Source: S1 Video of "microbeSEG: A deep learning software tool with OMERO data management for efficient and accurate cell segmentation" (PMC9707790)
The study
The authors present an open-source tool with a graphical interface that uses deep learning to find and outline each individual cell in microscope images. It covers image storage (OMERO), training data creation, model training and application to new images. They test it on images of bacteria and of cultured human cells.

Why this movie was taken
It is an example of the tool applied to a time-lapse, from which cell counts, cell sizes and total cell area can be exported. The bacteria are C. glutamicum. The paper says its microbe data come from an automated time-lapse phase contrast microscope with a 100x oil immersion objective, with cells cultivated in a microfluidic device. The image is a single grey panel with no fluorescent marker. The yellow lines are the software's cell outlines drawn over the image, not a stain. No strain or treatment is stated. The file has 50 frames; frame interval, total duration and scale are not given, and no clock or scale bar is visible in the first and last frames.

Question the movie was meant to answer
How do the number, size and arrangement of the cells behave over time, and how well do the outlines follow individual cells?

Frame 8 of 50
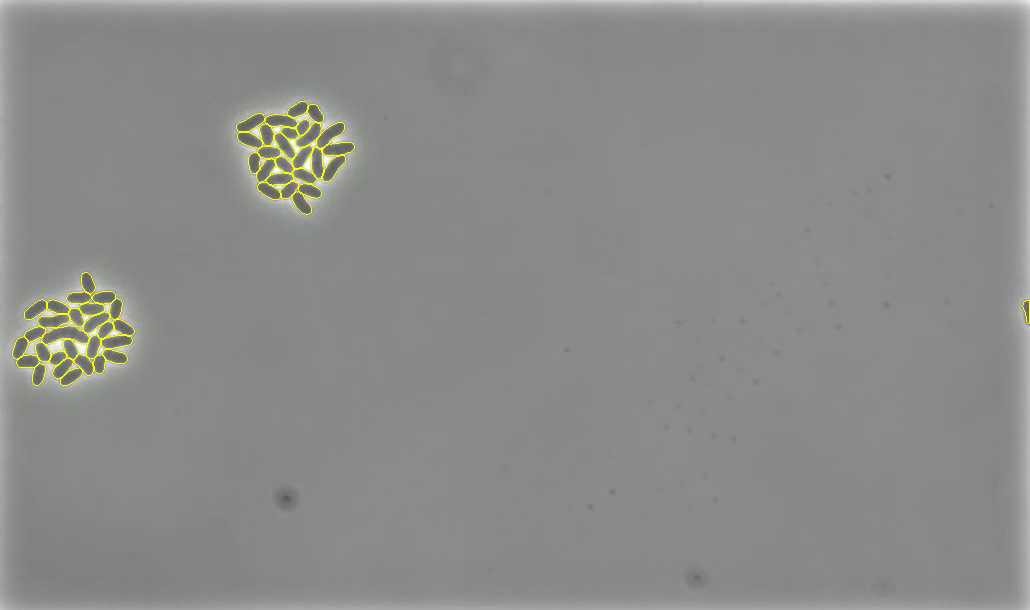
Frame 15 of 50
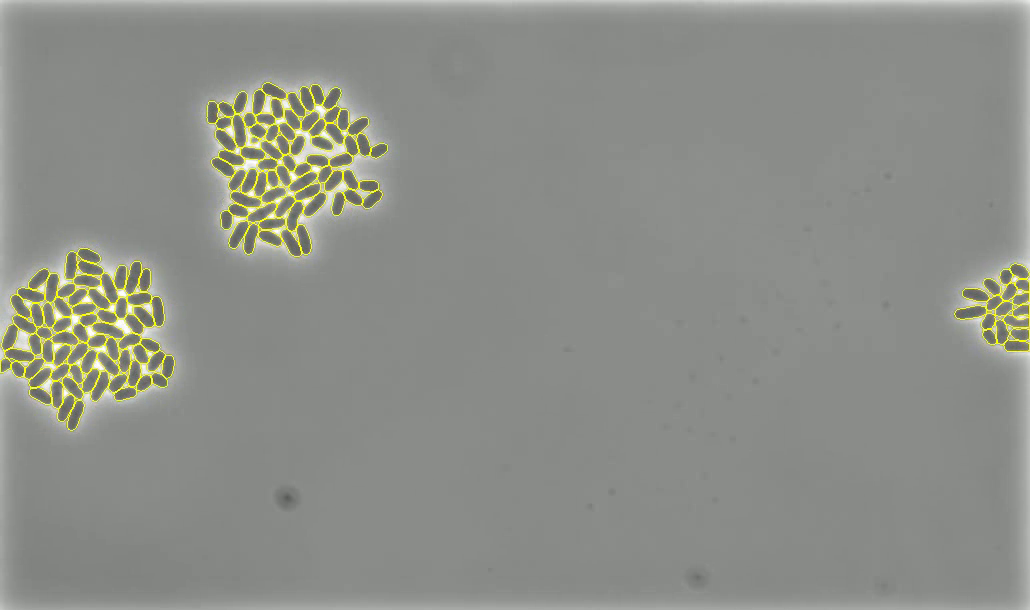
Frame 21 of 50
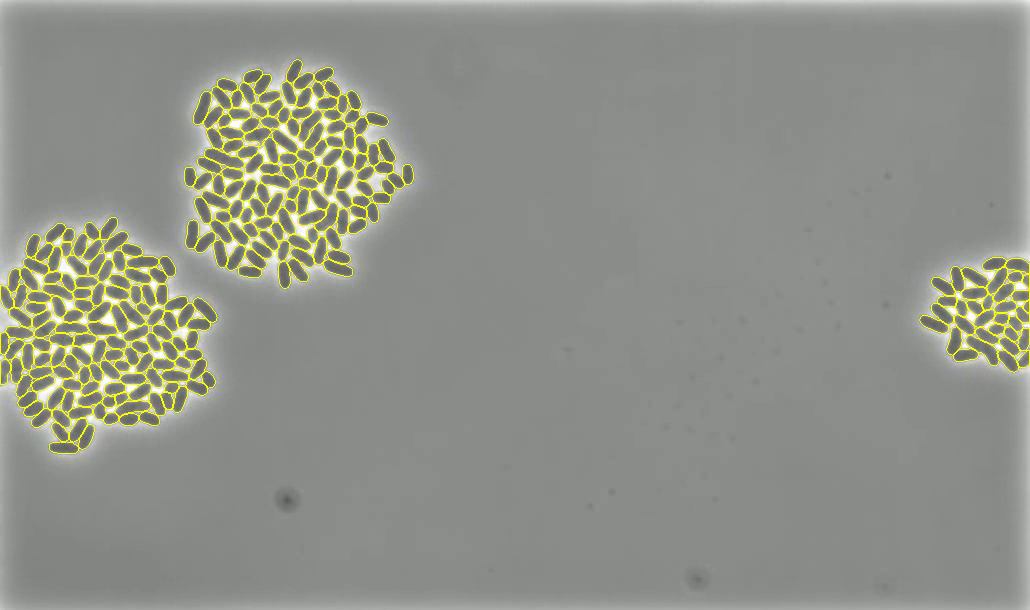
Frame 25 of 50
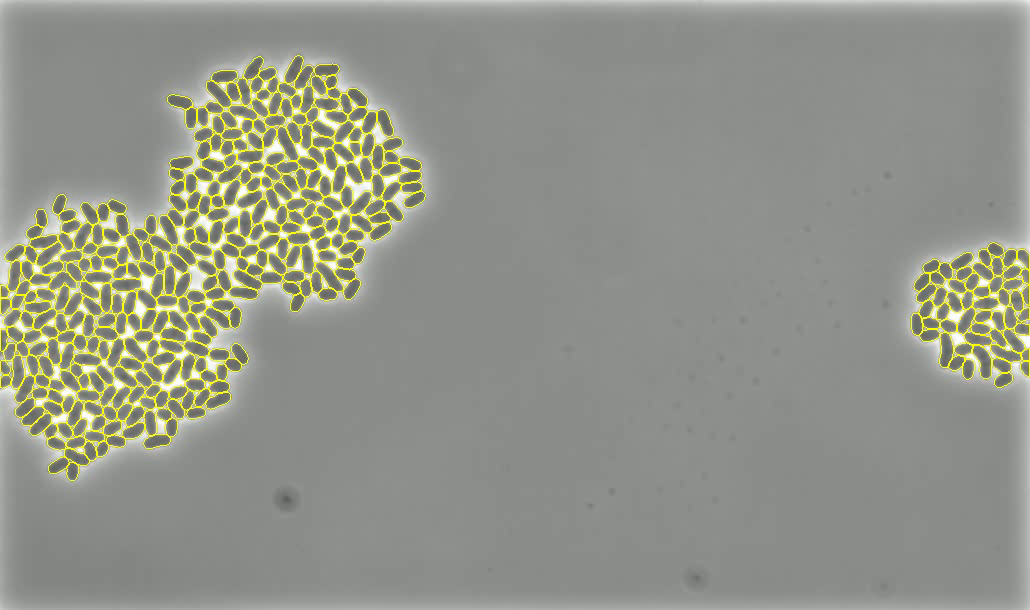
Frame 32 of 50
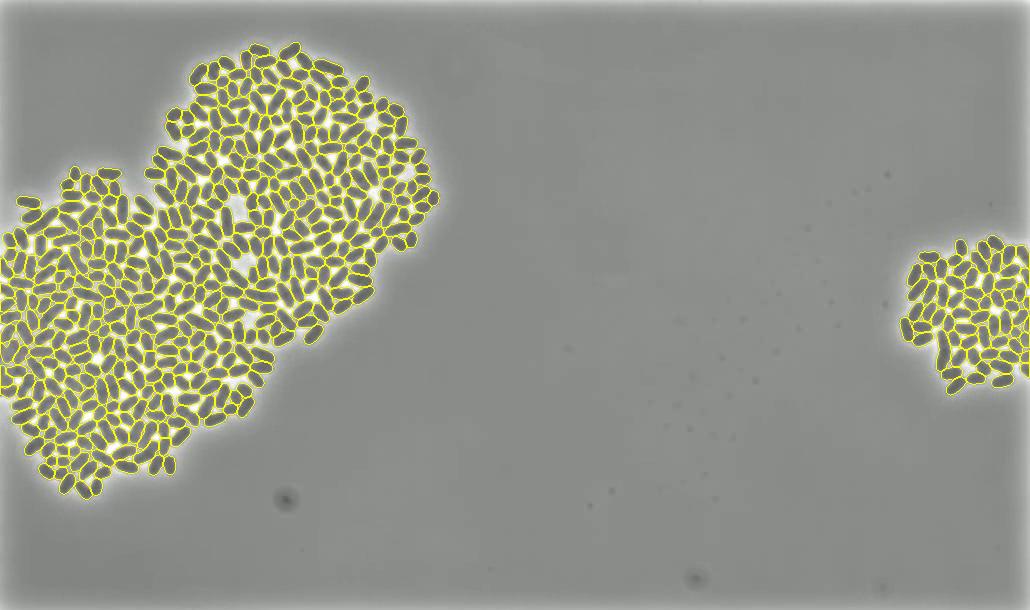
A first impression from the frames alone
Separate colonies of different visible size slow together and nearly stop while most of the chamber is empty. Seen: the two main colonies follow almost matching counts (about 25 and 27, 67 and 67, 124 and 123). They and the smaller third colony then slow over the same frames to a near-standstill, although all have free margins. Known: continuous perfusion is expected to sustain growth in thin chambers. Inference: the limit is chamber-wide (stalled flow, depleted nutrient or oxygen, by-products, temperature), not local crowding. The background mentions no treatment or arrest. A growing frame interval would give slower, not faster, apparent deceleration, but a shortened interval could imitate it.

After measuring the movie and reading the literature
Separate bacterial colonies slow down almost together
In one movie, all three visible bacterial colonies slowed gradually and nearly stopped growing within a few frames of each other, even at their free edges and although one had only about 70 visible cells, so a shared influence is more likely than lack of space, but what it was is unknown.

What cannot be tested comes first: this is one movie with no clock, no record of flow, medium or temperature, and no companion recording. The cause is therefore inference. What is seen is a near-common slowdown in three of three visible C. glutamicum colonies.

I recovered every outlined cell; totals reproduce the rows of Fig 7b within two cells. Elongation of matched cells, which is unaffected by cells leaving the frame, fell from about 0.07-0.08 per frame around frames 17-20 to 0.015-0.018 around frames 29-32 and 0.003-0.005 by frames 37-40, in all three colonies. Rods at free margins did the same in three of three colonies, though a trace of growth remained (0.0025-0.0048 per frame). The colonies were not perfectly synchronous: B trailed A by about 1.25 frames and C by 1.5, while C and A could not be separated. The decline is gradual from about frame 10.

Colony size does not explain it. At about 66 visible cells A and B elongated at 0.094 and 0.104 per frame, C at 0.006, although C is cropped by the frame. Crowding does not either: margins slow, and the ratio of cell area to footprint stays constant. Interior cells were slightly slower only around frames 29-33; an injected doubling of margin growth would have been obvious.

Cell length gives partial evidence of a real change in physiology rather than a changed frame interval. It falls from about 25 to 18 pixels in A and B, but this begins in the first frames, and in C it falls only from 20.8 to 18.5, with no shortening at the margin. A shortened interval may therefore contribute, but a roughly 70-fold shortening as the sole cause is unlikely.

A shared limit across the field, most simply depleted or fouled medium, is my preferred reading. The logistic curve fits well, but an externally timed decline fits equally well. Fig 2 shows C. glutamicum files labelled "WT_1h", whose meaning and relation to this movie are unknown, so a planned change stays open. "Empty chamber" should read "empty field", since C grew in from outside.

The paper plots the total plateau without comment in the passages read, but not by colony. Imposed carbon or iron limitation is known to stall C. glutamicum microcolonies (PMC4625966), and simulations predict weak gradients inside such colonies (PMC5481542). This is an ordinary-looking approach to stationary phase, measured here colony by colony.

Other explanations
1. Imposed or accidental chamber-wide change (planned medium switch, stalled pump, temperature): about 30%. For: near-synchrony, and the timed sigmoid fits as well as the logistic. Fig 2 lists C. glutamicum files named WT_1h_15 and WT_1h_20; "1h" might denote a schedule, but its meaning, and whether this movie is one of them, is unknown. Fig 3 shows WT_1h_20 frame 22 with confluent crops, unlike this movie's frame 22, so it is probably not that file. Against: a decline spread over more than 20 frames.
2. Shortening frame interval as the sole cause: about 6%. It would need a roughly 70-fold progressive change and would not by itself shorten cells in A and B. A partial contribution is not excluded; C's weak shortening makes this argument weaker for C.
3. Light damage: about 7%. C's cells were outside the frame early yet slowed with or slightly before the others; illumination may extend beyond the crop.
4. Crowding or a colony-size limit: about 4%. Margins slow in 3 of 3 colonies; cell-area/footprint ratio stays 0.48-0.49 from frame 10 to 50; C slows at a visible count where A and B grew fast. Limitation: C is cropped.
5. Diffusion limitation inside each colony as the main cause: about 3%. Only a weak, late gradient; doubled margin growth would have been seen.
6. Segmentation or repeated-frame artefact: negligible. Counts match Fig 7b; all consecutive frames differ; edge cells are excluded from elongation.

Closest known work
Nearest: PMC4625966 (opened). C. glutamicum microcolonies in microfluidic chambers stagnate when carbon or iron is deliberately limited. Same: species, chamber-grown colonies, environment-driven arrest. Differs: cause imposed and known. What is left as new here is only the measurement in one movie that 3 neighbouring colonies of different visible size slow nearly together, margins included, without a stated treatment.
PMC5481542 (opened): simulations of C. glutamicum colonies in monolayer chambers; within-colony gradients usually small enough to assume homogeneity, supply channels assumed unaffected by uptake. Agrees with the weak gradient; no whole-chamber arrest.
PMC8517191 (opened): C. glutamicum colonies under pH pulses; lag or arrest after medium changes, colonies up to 1,000 cells under continuous supply.
PMC8594916 (opened): C. glutamicum with steady feed and temperature; comparison only.
PMC13059767 (abstract only): slow flow lets cells deplete nutrients; other species.
Picolitre batch-chamber work in C. glutamicum is a memory lead that search did not find; if it exists as recalled, novelty is lower.

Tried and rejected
Rejected as main causes: local crowding, colony-size threshold (with C's crop as a limit), strong interior starvation (and injection control in 32). Models: Gompertz fitted poorly; Monod batch collapsed to the logistic; logistic and timed sigmoid could not be separated.
Withdrawn from my first version: that cells in all colonies shorten from 24-27 to 18 px. This holds for A and B; C falls only 20.8 to 18.5 px and its margin cells do not shorten. Also withdrawn: that no timing change could contribute.
Not used: cell darkness, falling from 28 to 23 units at margins but confounded by halo and exposure. A first drift estimate failed and was replaced by template matching. The chamber wall could not be located: all four borders have a bright rim, yet C enters from the right.

